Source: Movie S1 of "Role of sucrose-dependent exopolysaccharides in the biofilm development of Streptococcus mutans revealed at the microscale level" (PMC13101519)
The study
The authors follow the dental caries bacterium S. mutans (strain ATCC 25175 and a mutant lacking the glucan-making enzyme gene gtfB) under the microscope, with and without sucrose, to test what sucrose-derived exopolysaccharides do during biofilm development.

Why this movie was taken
It belongs to the measurements of the shape and stiffness (persistence length) of cell chains floating freely in liquid. It shows chains in BHI broth without added sucrose; a companion movie shows BHI + 1% sucrose. The caption does not name the strain; it is probably wild type, as in the matching figure, where chains were imaged after 15 h of cultivation. Single-panel greyscale view, apparently bright-field with a 100x oil objective, with no fluorescent marker. The caption says "examples", so the movie may join clips of different chains. Frame interval is not given. The white scale bar is unlabelled, probably 5 µm judging from the stated camera pixel size.

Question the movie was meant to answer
What shapes do freely floating chains take in medium without added sucrose, and do those shapes change over time?

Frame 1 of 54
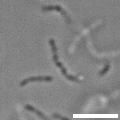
Streptococcus mutans grows as chains because each ovoid cell divides across its long axis and daughters stay joined by shared wall at the poles until wall hydrolases cut them apart. The wall is stiff peptidoglycan, so a chain's flexibility probably lies mostly in the narrow junctions between cells. S. mutans has no flagella, so a chain in liquid should move only by Brownian motion and flow. With sucrose, glucosyltransferases such as GtfB build sticky glucans that can coat and crosslink cells. Without added sucrose, little glucan should form, so this movie shows the baseline: whether a bare chain bends under thermal forces, or holds a shape fixed by how its cells are joined.

Here the population consists of short, separate chains and no compact clump, as expected with little glucan glue. The central chain, roughly 6 µm long if the bar is 5 µm, shows a beaded outline of several cells and curves gently, with its direction shifting along the row rather than folding sharply; its neighbour is nearly straight with one bent end. Other chains appear pale and blurred, or fade along their length, because they lie or tilt out of focus, consistent with suspension at different depths. One frame cannot separate momentary bending from permanent curvature.

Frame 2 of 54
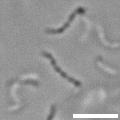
The central chain probably bends or rolls as water molecules buffet it. Its cells stay joined and its contour length is about the same, so growth or separation need not be invoked. Its single gentle arc has become a shallow S: the upper end now turns outward, while the lower half has straightened. If this is true bending, small angle changes at several septal junctions would be enough, with the cell bodies staying stiff. A rigid chain with a three-dimensional curve could look similar after rolling about its long axis, so two frames do not prove flexibility.

The surrounding chains have shifted more, and some have gone in or out of focus, as expected for unattached chains diffusing and tilting through the depth of the liquid. The chain above now also looks S-shaped, with a compact dark end that probably tilts along the viewing axis, but it cannot be matched confidently to the earlier one. The central chain remains separate from its neighbours, with no sign of clumping.

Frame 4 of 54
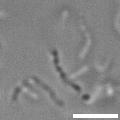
The central chain keeps changing shape while its cells stay joined, which fits thermal bending at the junctions between cells. The outward turn at its upper end is lost first, leaving a smooth arc. The chain then bends more locally about a third of the way from its lower end, at a thin, pale stretch that may be a flexible septal junction. It also rotates toward the vertical. Its length stays near 6 µm, apart from a slight shortening midway that suggests tilt, so rolling of a fixed three-dimensional curve still cannot be excluded.

The dark body beyond the lower end is probably the tilted tip of another chain, with the adjoining pale streak its out-of-focus remainder. A released daughter cell is less likely, because the central chain has not lost a comparable length. Neighbours turn over too fast to follow from frame to frame, whereas a point a little above the middle of the central chain has moved only about 1 µm since the first frame. This chain is therefore either held in place or followed by the view.

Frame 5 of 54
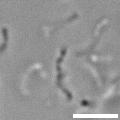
The central chain has turned clockwise toward the vertical and its whole arc has deepened, as stiff cells linked by yielding junctions would allow. The upper third now leans back, and the lower bend, at about the same place along the chain as before, also tightens, from roughly 25° to 35-40°. Individual cells look slightly offset from one another, as expected if several septal junctions flex. Because both bends keep their position and sense while the total turn rises, the junctions there may be set at an angle, perhaps by uneven splitting of the shared wall, and the change may be partly a curved chain rolling flatter into view. Two frames cannot settle this. The chain also looks longer, which fits that tilt; growth is unlikely between adjacent frames.

The dark body has moved farther from the chain's tip and now trails a faint extension, which supports another chain tilted in depth over a released cell. Out-of-focus neighbours also curve, one into a deep hook, but their real shapes are uncertain.

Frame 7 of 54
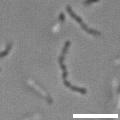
The chain is now bending most in its lower third, while its cells stay joined. That end swings steadily outward through the interval, first as a smooth arc and then as a marked turn of roughly 55°, leaving the chain C-shaped. The upper arm barely changes direction, so the whole chain is not simply rotating in the image plane. The turn spreads over about two junctions, as expected if neighbouring septa each yield a little. My suggestion that this bend was set at a fixed angle is weakened, although a built-in angle with flexing around it remains possible.

The visible contour also lengthens, from about 5.7 to 7 µm on the assumed bar. Growth is unlikely over three frames; the chain has probably tilted flatter into focus, which could account for some of the apparent bending.

The dark body fades and disappears while the central chain loses no cells, again favouring a separate chain over a released cell. Well-focused neighbours are also gently sinuous, so curvature is not peculiar to this chain.

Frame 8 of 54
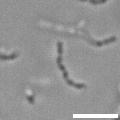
The central chain now mostly turns as a unit while keeping its C shape, which suggests its bends can outlast one frame even though its junctions flex. Its whole length swings about 10-20° counter-clockwise. The lower bend stays near 50-60°, while the upper bend opens only slightly, from about 40° to 30°, so either a slowly relaxing bend or some built-in angle would fit. In the upper part, short straight segments meet at pale constrictions, and the direction changes below the second of these segments, which supports stiff cells hinged at septal junctions. The visible contour falls from about 7 to 6.5 µm as the lower tip fades, probably because that end tilts out of focus; no cell is seen to leave.

Above it, a sinuous, mostly out-of-focus chain appears roughly 9 µm long, unless several chains overlap. Its apparent side branch is probably another chain at a different depth, since this species divides along one axis and should not branch.

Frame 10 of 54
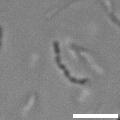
The central chain keeps its overall C shape while the angles within it fluctuate, so thermal flexing probably works around a bend that is either built in or slow to relax. The upper bend tightens from about 30° to 45° and then opens again, so its earlier opening was probably fluctuation rather than steady straightening. Meanwhile the chain swings about 10° counter-clockwise and its lower tip curls inward. Its in-focus contour stays near 6.3-6.5 µm, giving no sign of growth or separation.

A dark spot briefly appears beside the lower tip, seemingly joined to it by a faint link. It could be the chain's own last cell pointing along the viewing axis, which would restore the roughly 7 µm contour seen earlier, or the end of the pale neighbour that reaches the same place. It is gone in the next frame, so a released cell or lasting attachment is not shown. The nearby chains that can be traced look unbranched, consistent with the earlier side branch being an overlap.

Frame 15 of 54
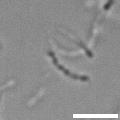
The central chain now seems to roll as well as flex. Its curled lower end first gives way to a compact bright spot at the tip, as expected if the last cells swing out of focus and point along the viewing axis, which makes part of the bend's disappearance an effect of orientation. The remaining chain then looks almost straight, passes through a shallow S, and ends as a smooth arc with the turn shared among several junctions. From S to arc, the upper bend reverses while the lower one keeps its sense. That suggests junctions moving independently, though partial rolling of a twisted, stiff chain could mimic it. A planar, rigid C is now unlikely.

The chain also swings back and forth by tens of degrees, consistent with Brownian rotation. Its in-focus length falls from about 6.3 to 5-5.5 µm; tilt is likely, but loss of a terminal cell is not excluded. A pale, curved neighbour overlaps it and later lies clear, showing no lasting attachment, although the two probably sit at different depths.

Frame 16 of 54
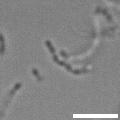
The central chain most likely still holds all its terminal cells, because its visible contour recovers from about 5.3 to 6 µm, or about 6.5 µm if the bright spot at its lower tip is included. That makes the earlier loss of a terminal cell less likely, with tilt the better explanation for the shortening. The lower end curls inward and fades into the bright spot, probably its last cell leaving focus, so the total turn along the chain grows from about 50° to at least 70°. Meanwhile the upper two cells line up as a straight segment above a pale constriction. Straightening in one part while another bends suggests junctions moving independently, although the recurring curl in the lower part also fits a built-in bend rolling back into view.

A long, strongly curved neighbour now runs close beside it, mostly out of focus; the dark body is probably its tilted end, and proximity does not show attachment. The short rod on the opposite side may be a free cell pair or part of a tilted chain.

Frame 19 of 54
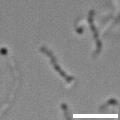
The central chain passes from a deep arc to a lopsided S while its lower end keeps curling the same way. It first spreads a turn of about 75° over several junctions, opens to a shallower arc, and then the upper end leans outward, the middle is nearly straight and the lower tip hooks sharply. Septal junctions bending independently could do this. However, the upper end fades as it leans out and the visible contour falls to 5-5.5 µm, among its shortest so far, probably because both ends tilt out of focus. A chain with a fixed, twisted curve would look straighter and shorter in just this way as it rolled, so the S is weak evidence for flexing on its own. No released cell is seen.

A neighbour briefly meets the hooked tip, making a V, but a chain lying there next is clearly apart. If it is the same one, they overlapped or touched without sticking, as expected with little glucan glue. Round dark spots with pale curved tails elsewhere are probably chains seen nearly end-on, supporting tumbling in depth.

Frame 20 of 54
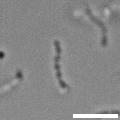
The central chain turns about 30° clockwise in the image while broadly keeping its S shape, so this step looks more like Brownian rotation of the whole body than a new reversal of bending. Its upper end is darker and sharper again, and the visible contour recovers from about 5.1 to 5.7 µm, which supports tilt as the cause of the earlier shortening and gives no sign of a lost cell.

Within the S, some junctions still appear to yield. The sharp hook at the lower tip opens into a gentler turn of about 40-45°, and the upper cells step slightly sideways at a pale constriction, as if rigid units pivot at septa. Rolling could contribute. The bright spot stays on the outer side of the curl while a faint tail continues inward, so my reading of it as the last cell is less secure; it may be an optical fringe of the tilting end.

No neighbour touches the chain.

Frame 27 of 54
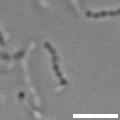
The central chain passes from S to C and back to S, with its cells still joined, as expected if thermal forces repeatedly flex the septal junctions. Its upper bend reverses first, giving a C whose total turn reaches about 65-70° as the lower end swings outward. The C then relaxes to a shallow arc of about 40°, and the upper bend reverses again while the chain rotates counter-clockwise. The fullest C is largely in focus, favouring real bending, though rolling could still contribute.

The visible contour rises to about 6 µm and falls to 4.8 µm. As it shortens, the bright spot at the lower tip becomes a streak about 1 µm long, close to the missing length and to one cell. That revives the terminal cell folded out of focus as the likeliest reading, although release or an optical fringe is not excluded. If it is that cell, the curl now points to the opposite side.

One neighbour bends into a deep hook, while another, with beads about 0.85 µm apart, stays nearly straight. None visibly attaches.

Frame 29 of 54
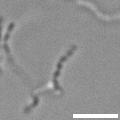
The central chain switches from S back to C, mainly because its upper arm swings about 75° clockwise. The middle turns only about 35° and the lower end hardly changes direction, so this is not the chain rotating as one body in the image plane: it bends, rolls, or both. The upper part first straightens and then bends in the opposite sense, while the lower part keeps curving the same way, giving a total turn near 65°. Most of this C is in focus and its beads step around the curve, as expected of stiff cells meeting at several septal junctions, but the chain also lengthens as it curves, so a curved chain rolling flatter into view probably contributes.

The visible contour recovers from about 4.8 to 5.5 µm, roughly one cell length, first as a short hook at the lower tip. That supports a retained terminal cell folding in and out of focus and weakens the case for release.

A chain about 5 µm long, probably the wavy one first seen below, now reaches the lower bend with its bright, out-of-focus end. This may be overlap or brief contact; attachment is not shown. Another neighbour bends about 50° at a pale constriction, consistent with a hinge between stiff cells.

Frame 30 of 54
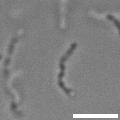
The central chain keeps its C shape but curls more tightly, probably as thermal forces bend the septal junctions in its lower third. Its upper arm holds almost the same direction while the lower arm swings outward by about 20°, raising the total turn from about 65° to 85-90°. Rotation in the image plane alone cannot do that. Nearly the whole chain is in focus, so much of the curve is probably real, although the lower arm may also have tilted flatter. The visible contour rises from about 5.5 to 6 µm, too fast for growth between adjacent frames and in line with a retained terminal cell returning to focus.

The neighbour whose bright end met the lower bend no longer touches it. A similar chain, pale above with a dark lower end, now lies several micrometres away and is probably the same one. The meeting was therefore overlap or passing contact, with no lasting adhesion, as expected with little glucan.

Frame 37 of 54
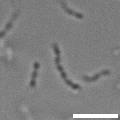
The central chain keeps its C for most of this interval, and the way it regains it suggests a built-in curve. The C flattens for a single frame to a turn of about 20-30° while a bright spot appears at the lower tip, then returns in the next frame to about 70-90°, with its two corners again about 2.5 and 4.8 µm from the upper end and the same small counter-step between them. A merely slow-relaxing bend should not reappear so exactly after being lost. The turn stays high while the chain swings counter-clockwise, then opens into a smoother arc of about 45-55°. The bend never reverses, and the chain looks shortest when it looks flattest, so much of the changing outline is probably a curved chain rolling and tilting, with flexing at septal junctions added.

The bright spot is replaced at once by a dark tip, and the visible contour rises from about 5 to nearly 7 µm, matching its early maximum. The spot was therefore probably the terminal cell or cells tilted out of focus, and release or net growth is unlikely. The last drop to about 5.7 µm probably reflects tilt.

A wavy neighbour about 3 µm long now lies near the lower tip but clearly apart; it is too long to be a fragment shed by this chain.

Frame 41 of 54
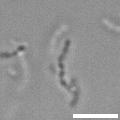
The central chain still seems to flex around a preferred C-shaped curve, and its brief straightening here is probably mostly tilt. Its lower arm disappears as a bright spot takes its place at the tip, leaving a nearly straight chain about 4.7 µm long. In the next frame the arm is back on the same side, giving the deepest C so far, with a turn of about 100° and a contour near 7.2 µm. That rebound again argues against growth or cell loss. The upper arm also leans over by roughly 25°, so true bending at the septal junctions probably adds to the change.

The wavy 3 µm neighbour, probably the same chain throughout, changes from S to J to other gentle curves, so a shorter chain flexes or rolls too. It then reaches the central chain's lower end, where the two outlines cross and the central tip can no longer be separated. This looks like a branch but is probably overlap or passing contact; adhesion would require them to stay joined.

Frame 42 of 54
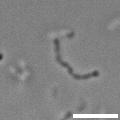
The central chain is free of the neighbour that crossed its lower end, so the branch-like crossing was overlap or passing contact rather than lasting adhesion, as expected for bare walls with little glucan. Its lower end now stands clear as a smooth arm with a dark tip, probably a last cell tilted along the viewing axis, and that neighbour can no longer be identified. Another chain, mostly out of focus, now lies across the upper tip; one frame cannot tell overlap in depth from contact.

The central chain returns to the deep C seen shortly before, with a turn near 100° and a contour of about 7.3 µm, which supports a preferred curvature and retained cells over growth or loss. The upper arm turns about 30° counter-clockwise and the visible lower part about twice as far, so bending or rolling adds to Brownian rotation. Nearly all of the chain is in focus, favouring a real curve. Midway, two short cells or cell pairs meet at a slight step while the arms curve smoothly, consistent with septal junctions that each turn the chain a little.

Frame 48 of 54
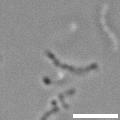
The central chain keeps its C shape but opens it, chiefly because its upper arm swings outward by nearly 40° while the direction of the lower tip ends almost where it began. The total turn falls from about 100° to 60-70°, with lower values on the way, and the bend never reverses. A point just above mid-chain moves by only about 0.7 µm through all this, so the chain swings about a nearly fixed place instead of drifting away as its neighbours do. That fits a chain with a preferred curvature that is held near its middle, with rolling and some flexing at septal junctions changing the apparent turn.

Twice the lower arm shortens to a bright spot and then returns in focus on the same side, while the visible contour varies between about 5.5 and 6.4 µm, below the previous 7.2 µm. The repeated return favours tilted terminal cells over release, but full length is not regained here.

A neighbour about 4 µm long, gently arched, passes close to the upper end and fades without visibly joining it. A different neighbour first appears pale beside the middle of the chain, then as a hooked dark end within about 1 µm, and later as a dark spot and bright spot on the same flank; if it is one chain, it lingers instead of passing. Below, dark ends and then short segments occupy one patch for several frames, so overlapping chains or a loose group are both possible; adhesion is not shown.

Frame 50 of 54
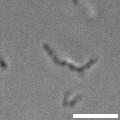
The central chain tightens its C again, probably by tilting flatter into focus as well as by flexing at septal junctions. Its total turn rises from about 70° to 80° and then 90° as the two arms end up swung in opposite directions, which rotation in the image plane alone cannot produce. The visible contour recovers in step, from about 6.2 to 7.1 µm, close to its earlier maximum. That supplies the full length missing in the last note and argues against cell loss.

The lower arm straightens beyond a sharper corner, while mid-chain cells step sideways at a constriction, bending slightly against the main curve. The same counter-step showed in earlier deep Cs, so it looks like cells joined at a set angle more than a fresh hinge. The faint stub outside the corner is probably an out-of-focus neighbour or optical fringe rather than a branch.

A pale chain crosses the upper arm and is gone one frame later. The segments below remain in the same patch, thinning to two short rods in a V. Neighbours elsewhere are replaced from frame to frame, so something there may be lingering, perhaps a chain held at one end, though its shape changes too much to identify.

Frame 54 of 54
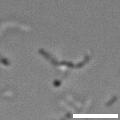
The central chain holds its C, with a turn near 90° in the clearest frames, and swings only about 15° counter-clockwise. Mid-chain, cells bend 25-30° against the main curve, and the step between them sharpens and softens from frame to frame, so one or two septa there are probably set at an angle, and perhaps more compliant. The contour shortens from about 7 to 6.2 µm as the lower tip curls and fades, more likely tilt than cell loss.

A neighbour keeps returning to the flank of the chain's middle. It appears as a dark end joined to a bright spot, then as round dark spots, then as two dark segments with a bright end against the chain, and finally as a dark spot with a pale tail. These are probably tilted chains seen partly end-on. If one chain is involved, it stays beside the central one for most of these frames, so loose contact or entanglement is possible; overlap at different depths would look the same. Another segmented chain still lies below.

Over the movie, the central chain moves among C, S and nearly straight outlines without visible growth or division, but the same two corners, about 2.5 and 4.8 µm from its upper end, keep the same sense almost throughout. A point near the first corner wanders by only about 0.3-0.4 µm while the ends sweep about 4 µm. Without added sucrose this chain therefore behaves mainly as a curved body pivoting about a nearly fixed place, probably held there; some flexing at its septa is likely, but rolling and tilt prevent measuring it.

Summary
*S. mutans* cells divide along one axis and stay joined at their septa, so they form chains of stiff, walled units linked by narrow junctions. Lacking flagella, these chains probably move only by Brownian forces and any residual flow. Times are frame numbers, because the interval is not given.

The central chain starts as a gentle arc (frame 1) and becomes a C by frames 7-8. It then looks arced, nearly straight or S-shaped (frames 10-15) and alternates between C and S until frame 29. From there it stays mostly C-shaped, with brief flattening (frames 31 and 39), reaching a turn of about 100° in frames 40-42 and about 90° near the end. Its visible contour varies from about 5 to 7.5 µm but repeatedly recovers, so tilt explains the shortening better than cell loss, and no net growth shows.

The chain does not drift. A point 2.5-3 µm from its upper end wanders by only about 0.3-0.4 µm, with no increase over longer intervals, while the ends sweep about 4 µm and most neighbours are replaced from frame to frame. A second dark body recurs at one border of the view (frames 3-8, 16-42, 47-54), so the view is probably fixed and this chain is probably held near its middle, perhaps by the glass, although the caption calls the chains freely floating and no attachment is visible. In the companion sucrose movie a single chain travels roughly 3 µm between frames. Most neighbours cross without sticking, but one or more linger beside the central chain's middle from about frame 45.

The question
The movie answers partly. Chains without added sucrose appear unbranched and mostly gently curved, from nearly straight to arcs, C, S and hooked forms (frames 1, 8, 20, 37, 54). The central chain's outline does change, and its arms turn by different amounts (frames 27-30, 48-50), which rotation in the image plane cannot produce. Much of this is probably orientation: the apparent turn falls when the visible contour shortens, and the same corners return afterwards on the same side. The S outlines in frames 26-27, with the upper bend reversed, are the best hint of true flexing at septa, though rolling of a twisted chain could also give them. Persistence length and relaxation time cannot be judged without a frame interval and a three-dimensional shape, and a held chain may not fluctuate like a free one. One chain per condition cannot show an effect of sucrose.

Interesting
First, the shape looks built in. Corners of about 20-25° on average recur near 2.5 and 4.8 µm from the upper end, with a small opposite step between them; the first never reverses locally in the frames that could be traced, and the C returns in one frame after being flattened (frames 31-32, 39-40). Uneven septal splitting could set such angles. Confidence is moderate to high that the curvature is persistent, and low for its cause. Three-dimensional recordings of many chains would test the first; for the second, one could label new wall and compare mutants lacking AtlA, whose loss lengthens *S. mutans* chains [PMC9377233].

Second, the fixed pivot could be weak adhesion of one or two cells to the glass without glucan, or entanglement with an unseen chain. Confidence is moderate that the chain is held, low for how. Imaging deeper in the liquid, or interference contrast at the glass, would separate attached from free chains.

Third, chain length varies widely, from rods of about 1-2 µm to chains perhaps 9 µm long. Separation may therefore be uneven between cells, though tilt and overlap distort these lengths, so confidence is low. Counting cells in flattened, membrane-stained chains, before and after gentle shear, would separate uneven hydrolysis from breakage.

